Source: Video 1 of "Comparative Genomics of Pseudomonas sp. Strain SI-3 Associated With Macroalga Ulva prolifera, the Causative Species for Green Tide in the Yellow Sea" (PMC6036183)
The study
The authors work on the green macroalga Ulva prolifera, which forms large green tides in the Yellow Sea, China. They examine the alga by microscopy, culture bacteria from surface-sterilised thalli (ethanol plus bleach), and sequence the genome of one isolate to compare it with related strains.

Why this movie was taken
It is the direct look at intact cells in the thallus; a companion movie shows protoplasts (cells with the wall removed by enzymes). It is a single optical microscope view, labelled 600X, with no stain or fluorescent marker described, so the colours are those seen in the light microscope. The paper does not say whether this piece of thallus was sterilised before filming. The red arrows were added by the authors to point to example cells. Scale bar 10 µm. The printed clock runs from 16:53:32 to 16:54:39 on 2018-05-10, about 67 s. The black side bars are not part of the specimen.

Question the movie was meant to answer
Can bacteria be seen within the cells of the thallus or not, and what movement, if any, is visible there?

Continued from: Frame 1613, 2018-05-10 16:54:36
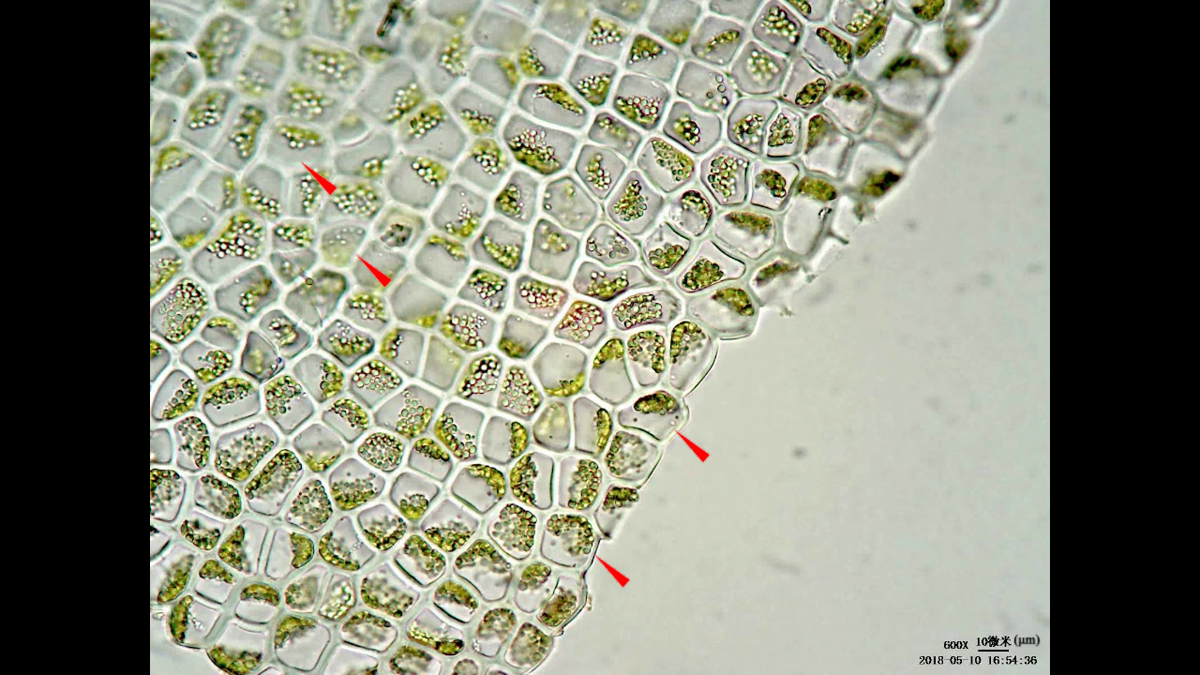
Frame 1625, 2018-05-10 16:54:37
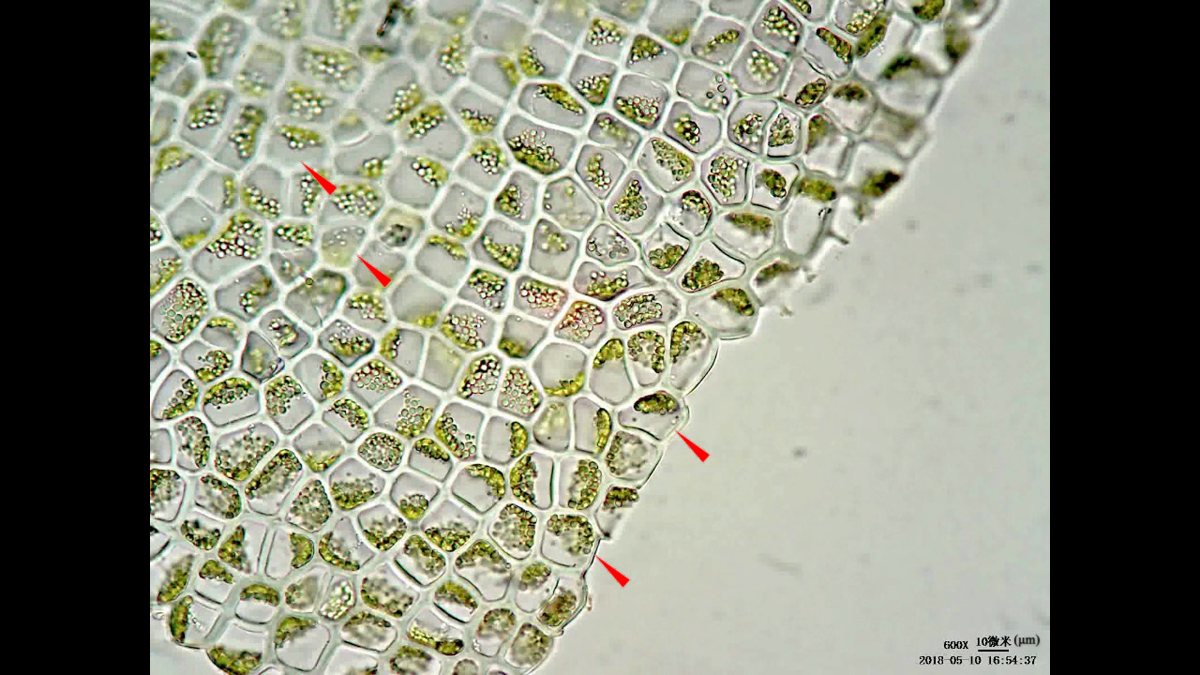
The cells show no visible reorganisation over this short step, about half a second. Chloroplasts keep to their walls and the reserve-like granule rafts keep their neighbours, in both the interior and the marginal cells. A small focus step at the end makes granules in many cells change contrast together, an optical effect rather than a response.

The small bodies in the clear parts of closed cells, including the few around a loose granule group a few rows in from the margin, stay where they were to within what can be judged. So short a time cannot separate tethering from jostling, and none makes a followable run.

Beyond the torn edge, the faint marks keep their places and only the background texture flickers, so nothing is seen leaking from opened cells or swimming outside. That absence is weak evidence, since small, low-contrast bacteria away from the focal plane could go unseen. Bacterial identity inside the cells remains open.

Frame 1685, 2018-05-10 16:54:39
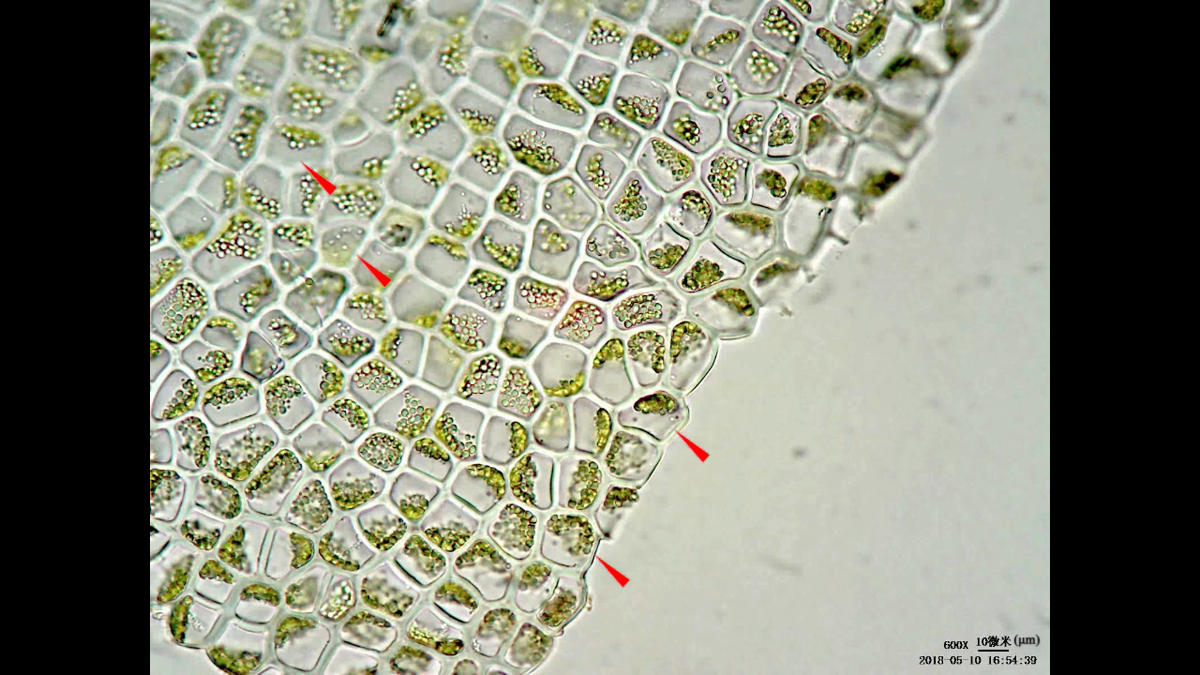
The cells end the movie as they have been throughout, with no visible reorganisation over these two seconds. Chloroplasts keep to their walls and granule rafts keep their packing; small contrast changes shared by neighbouring granules fit a slight focus drift.

In a closed cell several rows in from the margin, a few dark specks stay grouped in the clear part beside the chloroplast, probably restrained by cytoplasm, though they are too faint to measure well. In the upper arrowed marginal cell, a bright speck shifts about 0.8 µm and a dark one trembles by up to 0.7 µm, while a third near the wall does not move. No speck makes a swimming run.

Over about 67 seconds, then, the movie shows bacteria-sized bodies that probably lie inside intact cells. Some are nearly still, but several, above all in the arrowed cells, wander freely by micrometres through the clear space, as Brownian motion in sap would make them. It does not establish that they are bacteria: small loose granules would move the same way. A DNA stain or bacterial probe, with depth sectioning, would test that more directly.

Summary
This *Ulva prolifera* thallus is a sheet of walled cells. In *Ulva*, each vegetative cell typically holds one chloroplast and a thin layer of cytoplasm around a large vacuole. Here, pigment lies against one side or corner of many cells, beside a clear space that is probably vacuole. Refractile granules of about 2 µm crowd the chloroplasts, most likely as starch or lipid reserves.

From 16:53:32 to 16:54:39, the cells kept their outlines, chloroplast positions and granule packing, with no visible bulk streaming, swelling or shrinkage. Focus moved into the interior cells around 16:53:38–16:53:47, out to the margin by about 16:54:00, briefly past it at 16:54:21–16:54:22, and part way back to the interior from 16:54:35, exposing granules and specks at different depths. The one real movement was of specks about 1 µm across. Those in the upper arrowed interior and upper arrowed marginal cells wandered freely, by up to 4–5 µm in several seconds; some in the pale arrowed cell jostled by 1–2 µm. Others stayed within about half a micrometre, notably one by a curved chloroplast (16:53:59–16:54:34), probably held in cytoplasm or against a wall.

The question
The movie answers this partly. Bacteria-sized specks lie within the outlines of closed cells: in both arrowed interior cells from 16:53:32 to about 16:53:55, in the upper arrowed marginal cell at 16:53:32–16:53:37 and from about 16:53:56 to the end, and in other cells near the margin. Several share their cell's focal level, so they are probably inside. Movement is visible: the loosest specks cover about 1 µm in a second while granules beside them stay put. Their steps are nearly random in direction, and their spread corresponds to a diffusion coefficient of about 0.2–0.3 µm² per second, roughly half that of a free 1 µm sphere in water. Brownian motion in sap therefore explains it; no directed swimming was found, though brief runs between frames or out of focus could be missed. The movie does not establish that the specks are bacteria, because small loose granules or other organelles would look and move the same way. It neither confirms nor excludes internal bacteria.

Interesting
1. Neighbouring cells carry very different visible granule loads, and this persists as focus changes. Cells may differ in age, division stage or reserve storage, although depth still affects the comparison. I am moderately sure that the difference is real. Iodine and a lipid dye with depth sectioning would test its cause, as would darkness or nitrogen starvation.

2. Specks of similar size wander freely in some cells and are held in others, sometimes within one cell, as in the pale arrowed cell. The free ones may float in the vacuole and the held ones sit in the thin cytoplasm or on a wall. The difference in motion is clear, its cause a guess. A vacuole dye and a DNA stain, with tracking at steady focus before and after killing the cells, would test both place and identity.

3. By 16:54:04 and still at 16:54:20, an angular body and a thin, branching line are sharp over blurred interior cells, so they probably lie on the surface. They could be epiphytes, debris or crystals. I am fairly sure of the depth difference but not of identity. DNA staining and scanning electron microscopy, before and after surface sterilisation, would help.

